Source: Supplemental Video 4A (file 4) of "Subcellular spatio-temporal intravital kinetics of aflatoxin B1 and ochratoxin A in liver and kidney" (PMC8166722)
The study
The authors use two-photon microscopy in intact organs of anaesthetised mice to follow ochratoxin A and aflatoxin B1, which both have blue auto-fluorescence and need no label.

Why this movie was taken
It follows aflatoxin B1 in the exposed liver after one intravenous bolus (1.5 mg/kg) through a tail vein catheter, with recording started a few seconds before injection. Red is TMRE, a mitochondrial membrane potential dye that shows tissue morphology and is taken up more by periportal than pericentral hepatocytes. Blue is aflatoxin B1 plus any baseline auto-fluorescence. Green is CLF, a fluorescent bile acid analogue injected at the end of imaging to mark bile canaliculi. Single field with a white box, not explained in the text. Printed clock 0.0 to 116.9 min; scale bar 50 µm.

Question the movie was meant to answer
Where in the liver tissue does blue signal appear after aflatoxin B1 injection, when, and how does it change over time?

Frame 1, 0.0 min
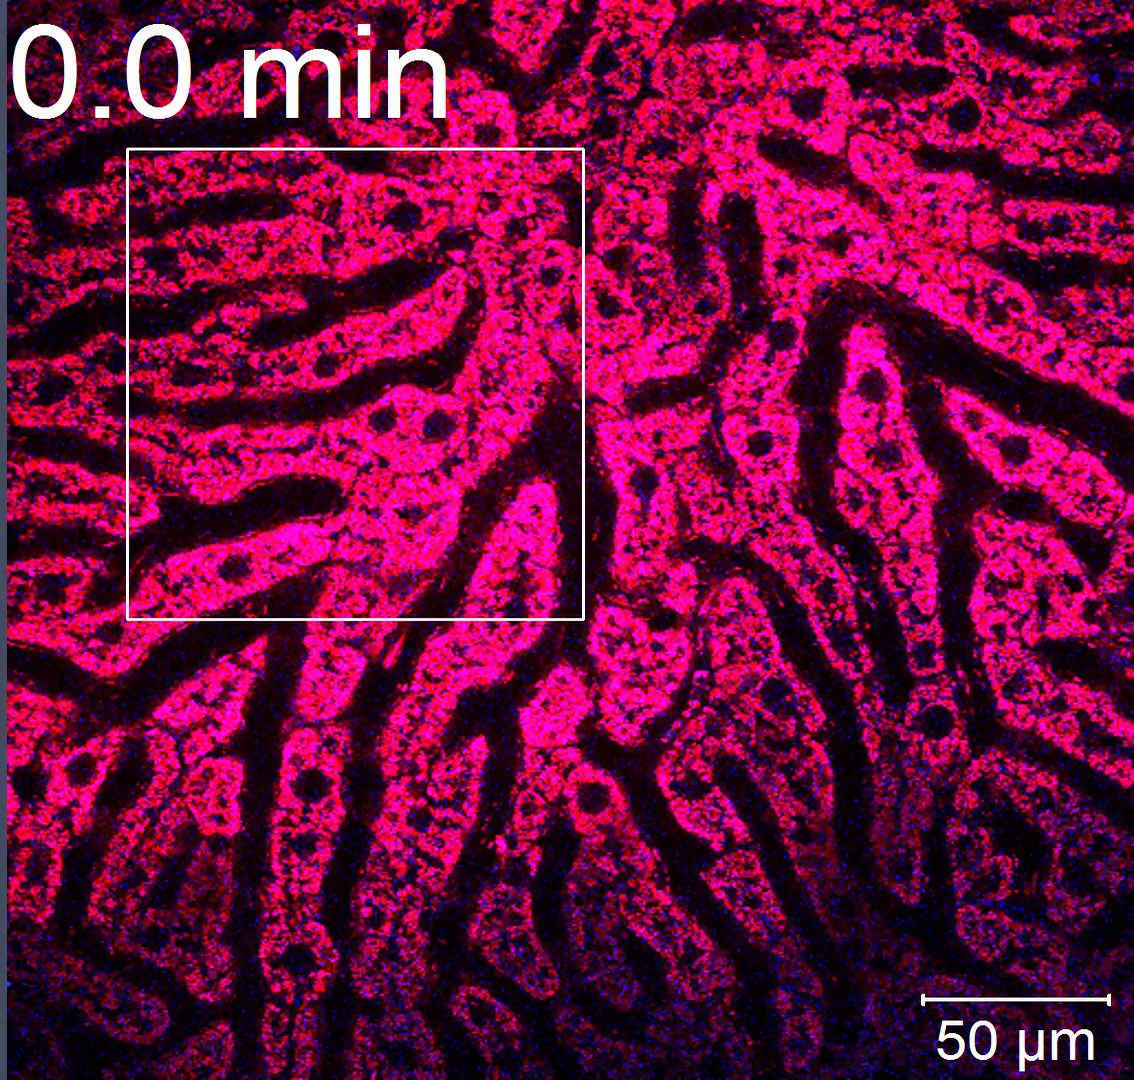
Hepatocytes here form cords one or two cells thick, separated by sinusoids, the capillaries that carry portal blood toward the central vein. Known anatomy gives each hepatocyte two working faces: a basolateral one, reached by plasma through fenestrated endothelium, and an apical one, where neighbours seal off bile canaliculi too narrow to pick out reliably until CLF marks them. The experiment asks how aflatoxin B1 moves through this layout. It is small and lipophilic, so it should leave plasma quickly; in other work, hepatocyte cytochrome P450s convert it to a DNA-reactive epoxide, while other metabolites are conjugated and excreted.

At this moment the tissue is at baseline. Hepatocytes hold TMRE in dense, granular cytoplasm, showing polarised mitochondria, and exclude it from their round nuclei, two of them side by side in what is probably one binucleate cell. The sinusoids are open and nearly signal-free, so no toxin bolus is evident in the blood. The weak signal in the toxin channel, which overlaps the mitochondria-rich cytoplasm, is therefore probably native fluorescence, largely NAD(P)H, and later rises must be judged against it. TMRE is stronger in the central and upper cords, suggesting a periportal position, although uneven imaging depth could also dim the lower edge.

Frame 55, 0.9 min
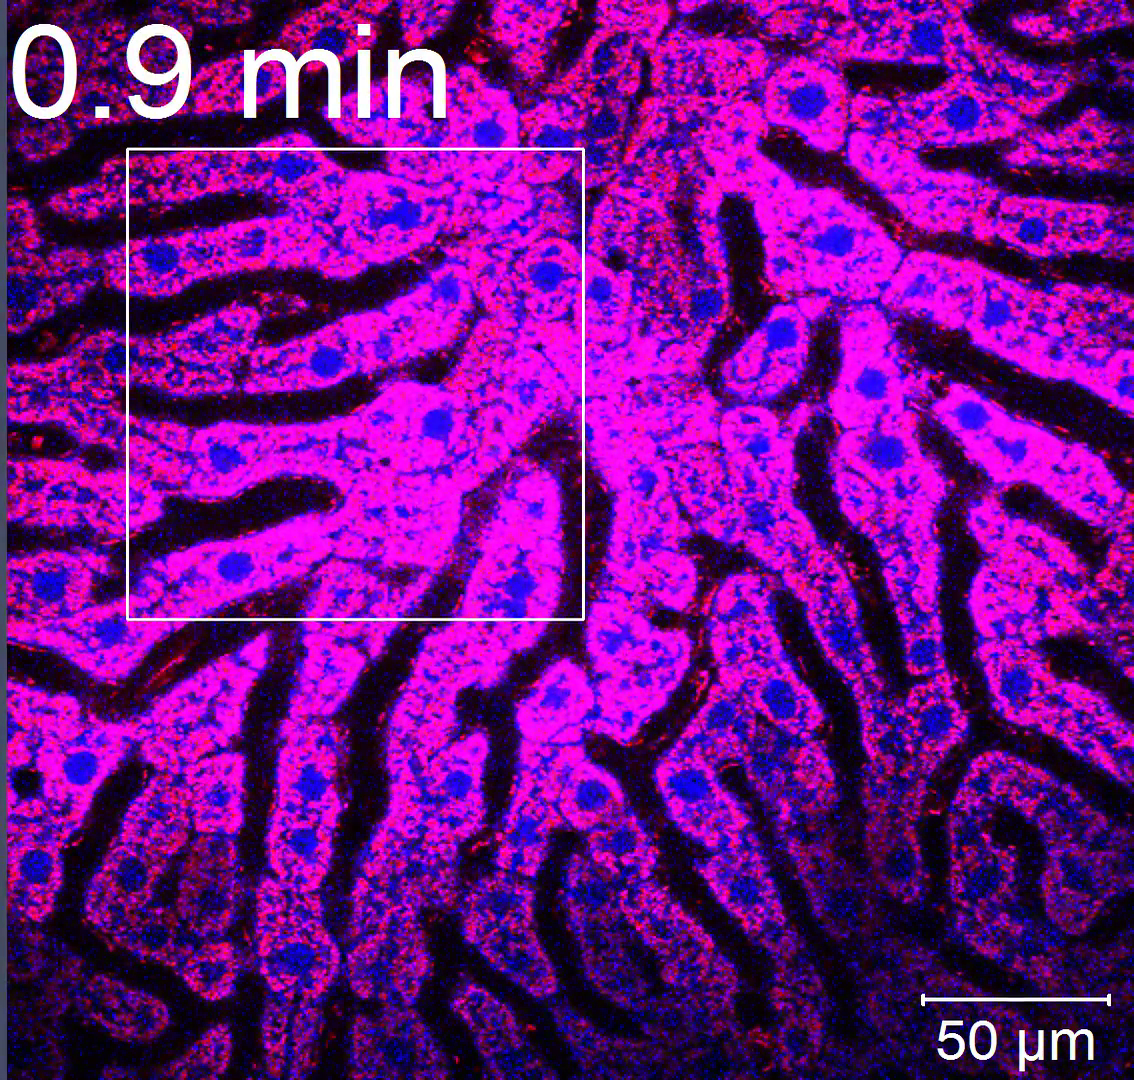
Hepatocytes are now taking up aflatoxin B1 faster than it builds up visibly in the blood. The toxin channel stays near baseline until about 0.5 min, rises faintly by 0.6 min, then climbs steeply by 0.9 min, while the sinusoids show no bright plasma phase ahead of the cells. The toxin probably crosses the fenestrated endothelium and the hepatocyte membrane within seconds and concentrates inside, though plasma levels may simply be too low to detect.

Both cytoplasm and nuclei fill. The nuclei, dark at baseline, give the clearest reading because they exclude TMRE; an NAD(P)H rise would be mostly mitochondrial and would not explain them. Nuclear entry this early probably reflects diffusion of a small molecule through the pores, and does not show DNA binding, which requires the epoxide.

Filling has an order. The TMRE-rich central cords lead, and nuclei in the TMRE-poor lower cords reach at 0.9 min roughly the level the central nuclei had at 0.7 min. Nuclei in both zones started almost equally dark, so imaging depth does not readily explain this lag; later delivery down the sinusoids, from periportal toward pericentral cells, does. TMRE remains granular, so mitochondria show no obvious depolarisation.

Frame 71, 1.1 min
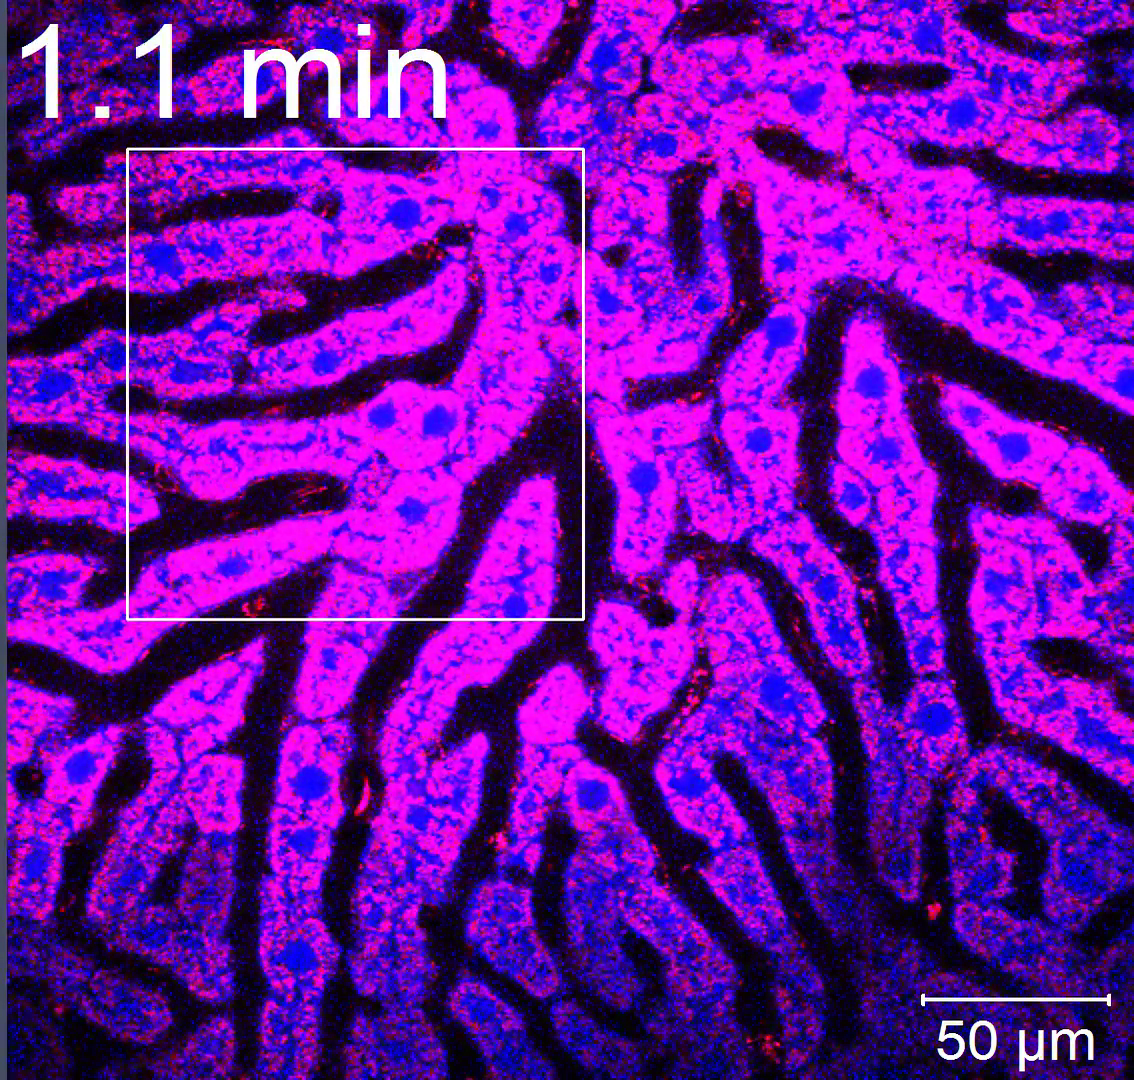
Hepatocytes go on accumulating aflatoxin B1, and most of the gain that can still be read is now in the weakly TMRE-stained cords toward the lower edge. After the focal plane shifts abruptly near 1.0 min, which brings other cells and sinusoids into view and is not vessel opening, cytoplasm and nuclei of these cords keep brightening in the new plane. The central cords are close to the top of the recorded range, so any further rise there would be clipped.

The lower, possibly pericentral cells are therefore filling later, not excluding the toxin. This fits blood being stripped of toxin by upstream cells first, with the remainder reaching downstream cells after a delay. Whether they take up as much remains open.

Sinusoids stay nearly toxin-free, while brief TMRE-bright streaks, probably passing blood cells, suggest they are still perfused. This fits extraction into hepatocytes keeping pace with delivery. No distinct toxin-filled canaliculi appear between cells, so uptake is visible but biliary export is not yet.

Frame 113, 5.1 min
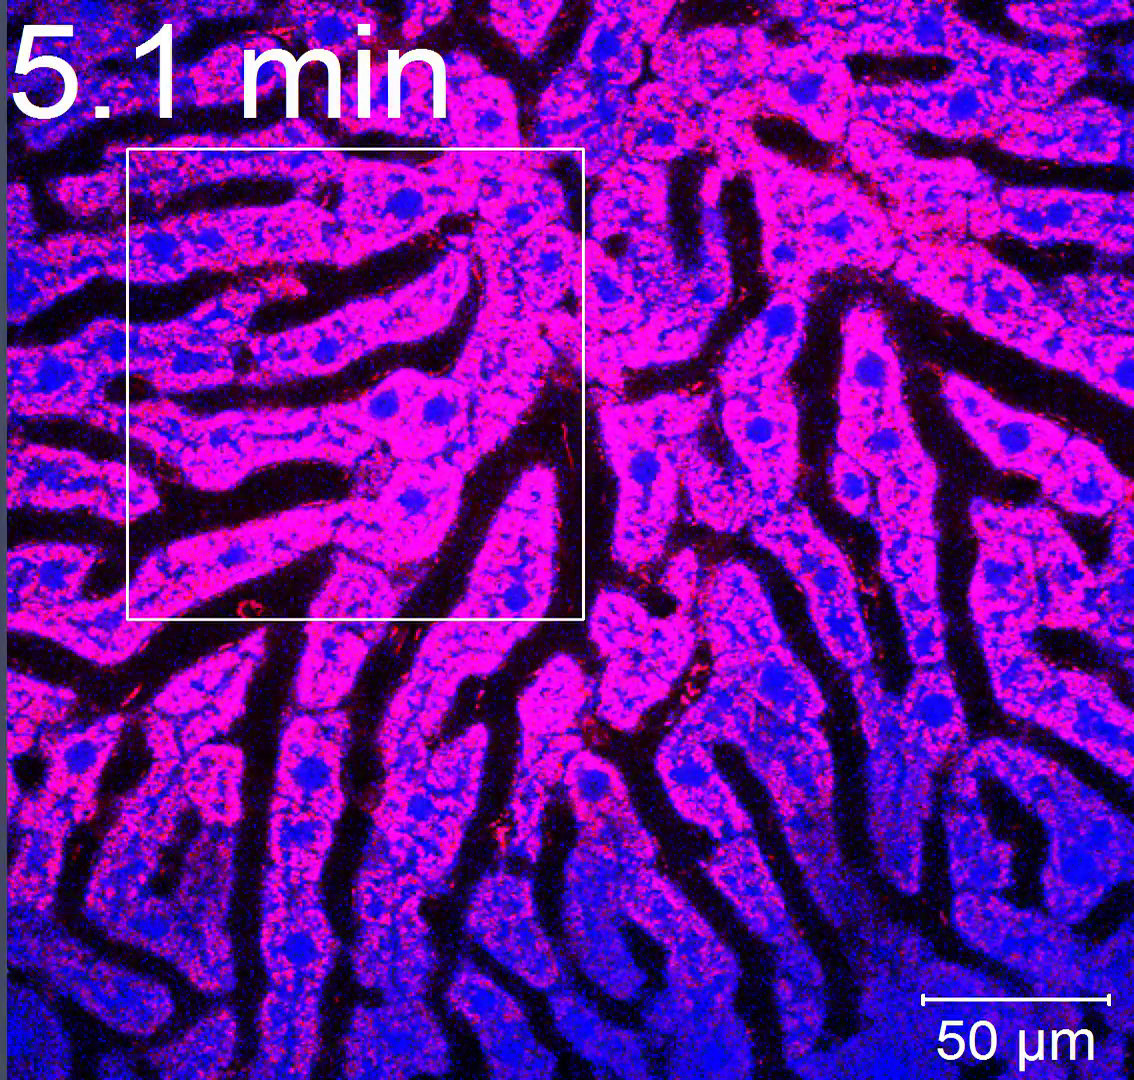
Hepatocytes complete their filling with aflatoxin B1 in sequence and then all begin to lose it. The TMRE-rich central cords are at their highest by about 1.2 to 1.4 min and fall slowly from about 2 min. The TMRE-poor cords along the lower edge are still gaining then, reach their highest signal between about 2 and 4 min, the outermost last, and are falling too by 5.1 min. Patches at the left margin also peak late, at about 2 to 3 min.

The two zones therefore differ mainly in timing. By 5.1 min nuclei, which exclude TMRE and so report toxin most cleanly, are about equally bright in both. The lower cords look more toxin-dominated because they hold less TMRE, which does not show that they hold more toxin. Clipping in the central cords hides how high their peak was.

Ordered filling fits periportal cells extracting toxin first and probable pericentral cells receiving what passes or is released from upstream. Zonal differences in P450 metabolism could contribute, but a difference in retention is not yet evident.

Sinusoids remain nearly toxin-free and no distinct canalicular signal appears, so the route of loss, whether blood, bile or metabolism, is unresolved. TMRE stays granular, with no clear depolarisation.

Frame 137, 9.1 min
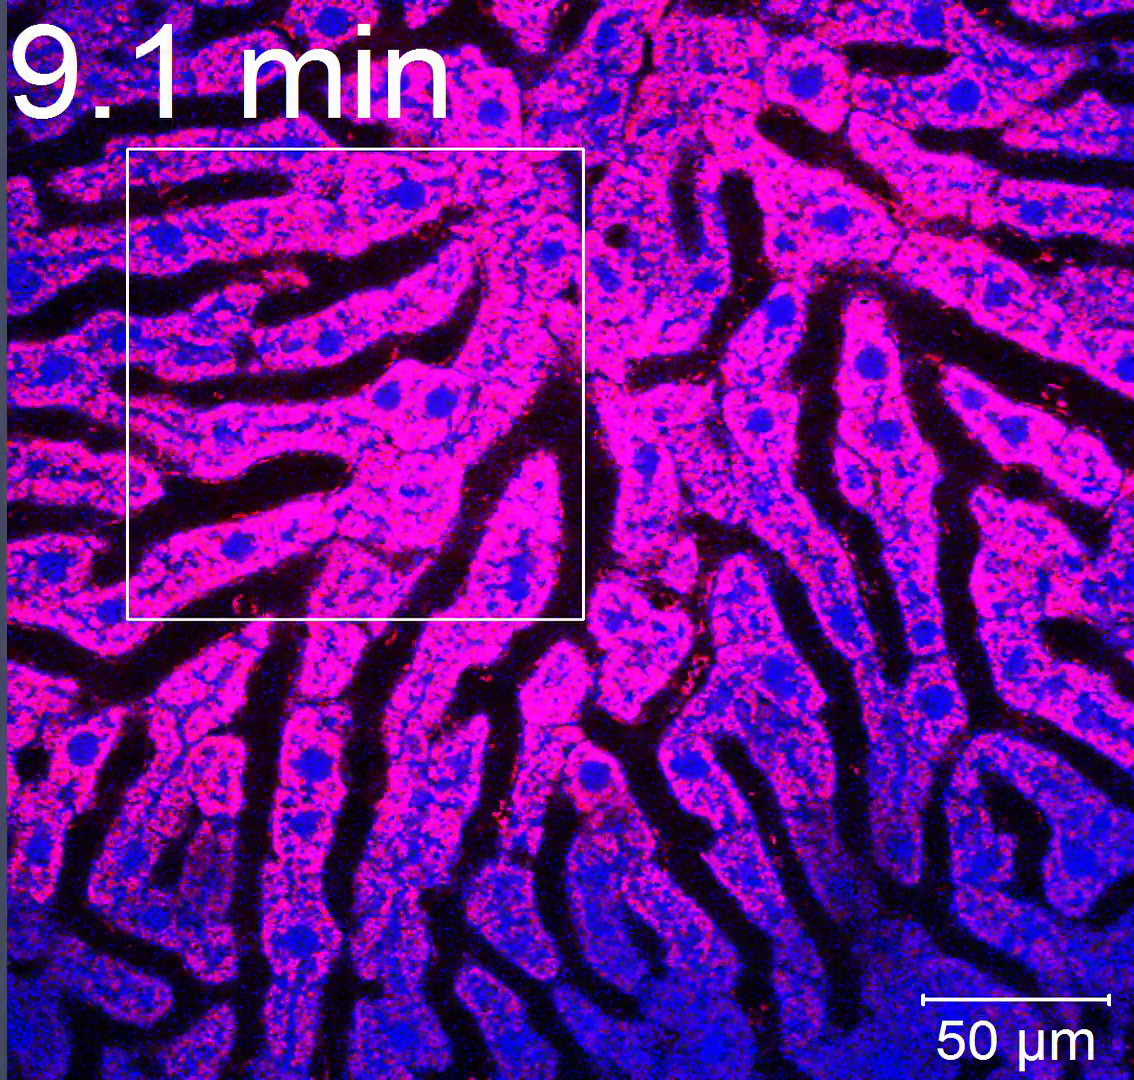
Hepatocytes have moved from net uptake to slow net loss of aflatoxin B1, and both zones now lose it in parallel. From 5.1 to 9.1 min the signal above baseline falls from nearly nine tenths to about three quarters of its peak in the TMRE-rich cords. The TMRE-poor, probably pericentral cords, which filled later, are only slightly behind in this decline. Nuclear signal is about the same in the two zones, so the contrast still seen between them is mainly one of TMRE. Loss is far slower than the filling that took about a minute, so clearance, by metabolism, bile or return to blood, now outpaces the falling supply.

Nuclei still hold clear signal; single nuclei that grow or shrink reflect slight focal drift, not toxin moving in or out. Sinusoids stay nearly toxin-free, although slow efflux into flowing blood would be diluted below detection. Borders between hepatocytes appear as thin lines no richer in toxin signal than nuclei or cytoplasm, so biliary concentration remains undetected. TMRE stays granular, arguing against gross early mitochondrial depolarisation.

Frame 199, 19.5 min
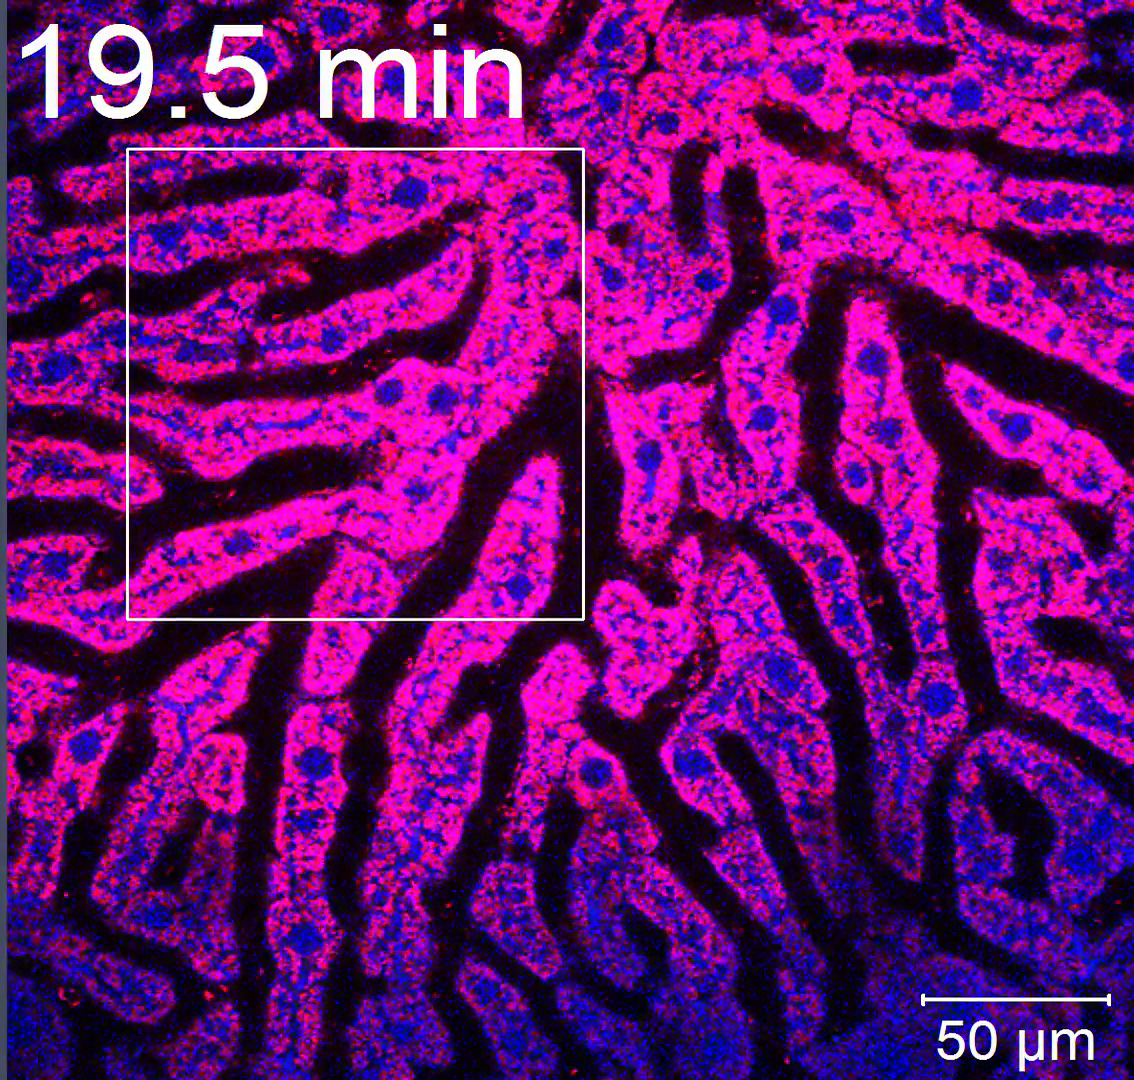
Hepatocytes clear aflatoxin B1 at about the same pace in both zones, and bile canaliculi have probably begun to receive it. From 9.1 to 19.5 min the signal above baseline falls from about three quarters to a little under half of its peak, in TMRE-rich and TMRE-poor cords alike. Nuclei are equally bright in the two zones, so the apparent toxin excess in the TMRE-poor cords reflects their weak TMRE and gives no evidence of trapping.

Nuclei dim by the same proportion as cytoplasm, so much of the nuclear toxin was probably free and exchanging with the cytosol. A smaller DNA-bound fraction could still be hidden in what remains.

Thin TMRE-free tracks along the middle of many cords fade less. They matched the nuclei at 9.1 min, exceed them by about 14.5 min, and are roughly a third brighter at 19.5 min. They were dark before the bolus, so stable native fluorescence does not explain them. Their course between neighbouring cells fits canaliculi collecting toxin or fluorescent metabolites, although toxin held in vesicles beside canaliculi would look alike.

Sinusoids stay nearly toxin-free, and TMRE stays bright and granular as toxin falls, so mitochondria remain polarised.

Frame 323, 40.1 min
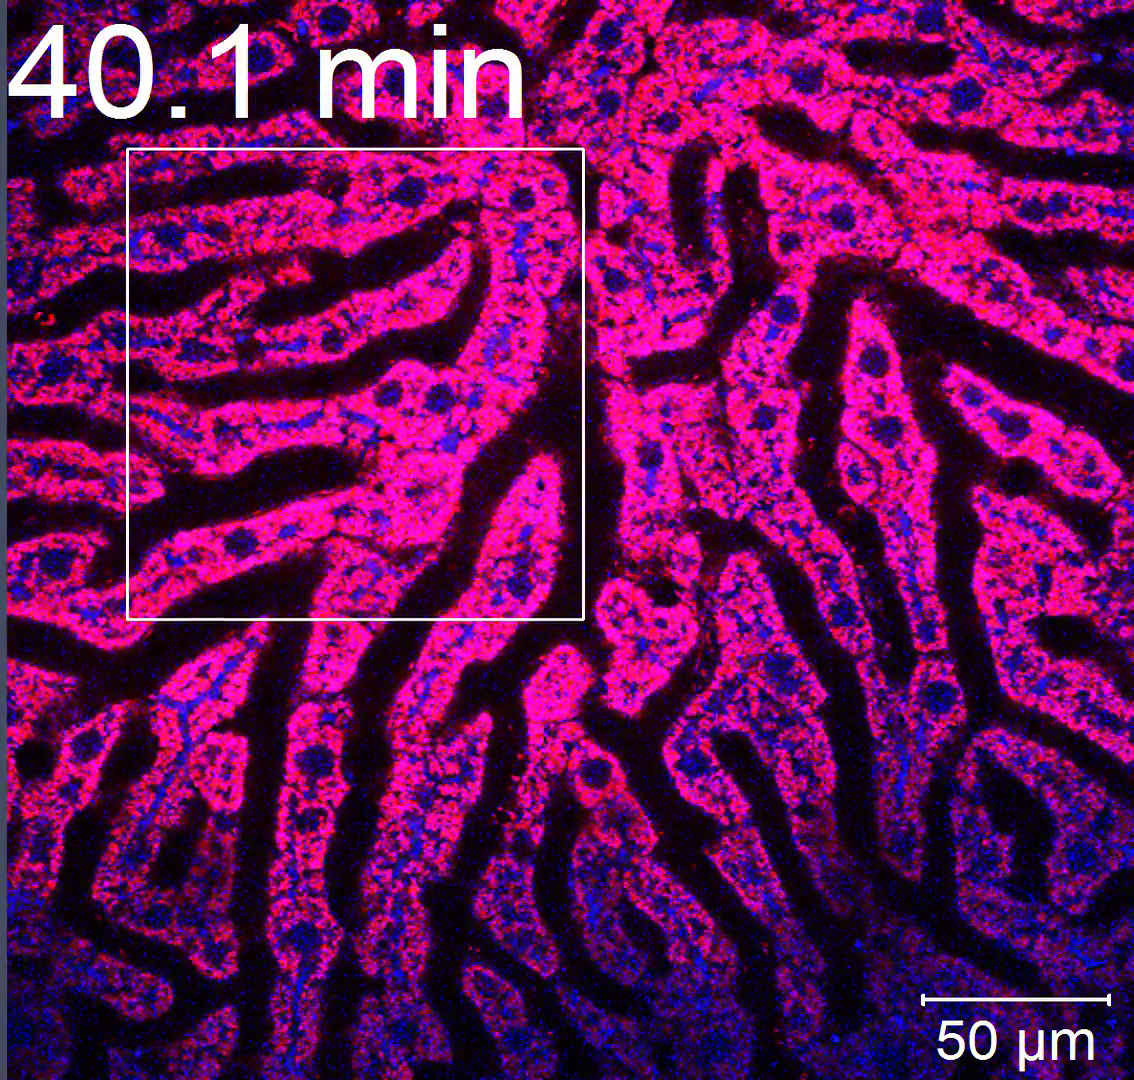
Hepatocytes keep clearing aflatoxin B1, but not evenly within the cell. From 19.5 to 40.1 min nuclei and cytoplasm lose about half of their remaining excess over baseline, in TMRE-rich and TMRE-poor cords alike. The thin, sometimes branched, TMRE-free tracks along the middle of many cords lose only about 10 to 20 percent of theirs, so they now clearly outshine the nuclei.

Their course fits bile canaliculi between neighbouring hepatocytes. Signal that was absent before the bolus and is held here while the cell empties suggests that toxin or fluorescent metabolites are being secreted into bile about as fast as bile loses them. Vesicles or lysosomes that took up toxin beside the canaliculi could look alike; CLF should test the position. In other work, intravital imaging of aflatoxin B1 in mice is reported as showing transient nuclear enrichment and clearance into bile canaliculi (PMC10567917), which agrees.

The nuclear loss further supports a mostly free, exchangeable pool, without excluding a small bound fraction. Sinusoids remain nearly toxin-free, giving no sign of return to blood, and TMRE stays granular, so mitochondria remain polarised.

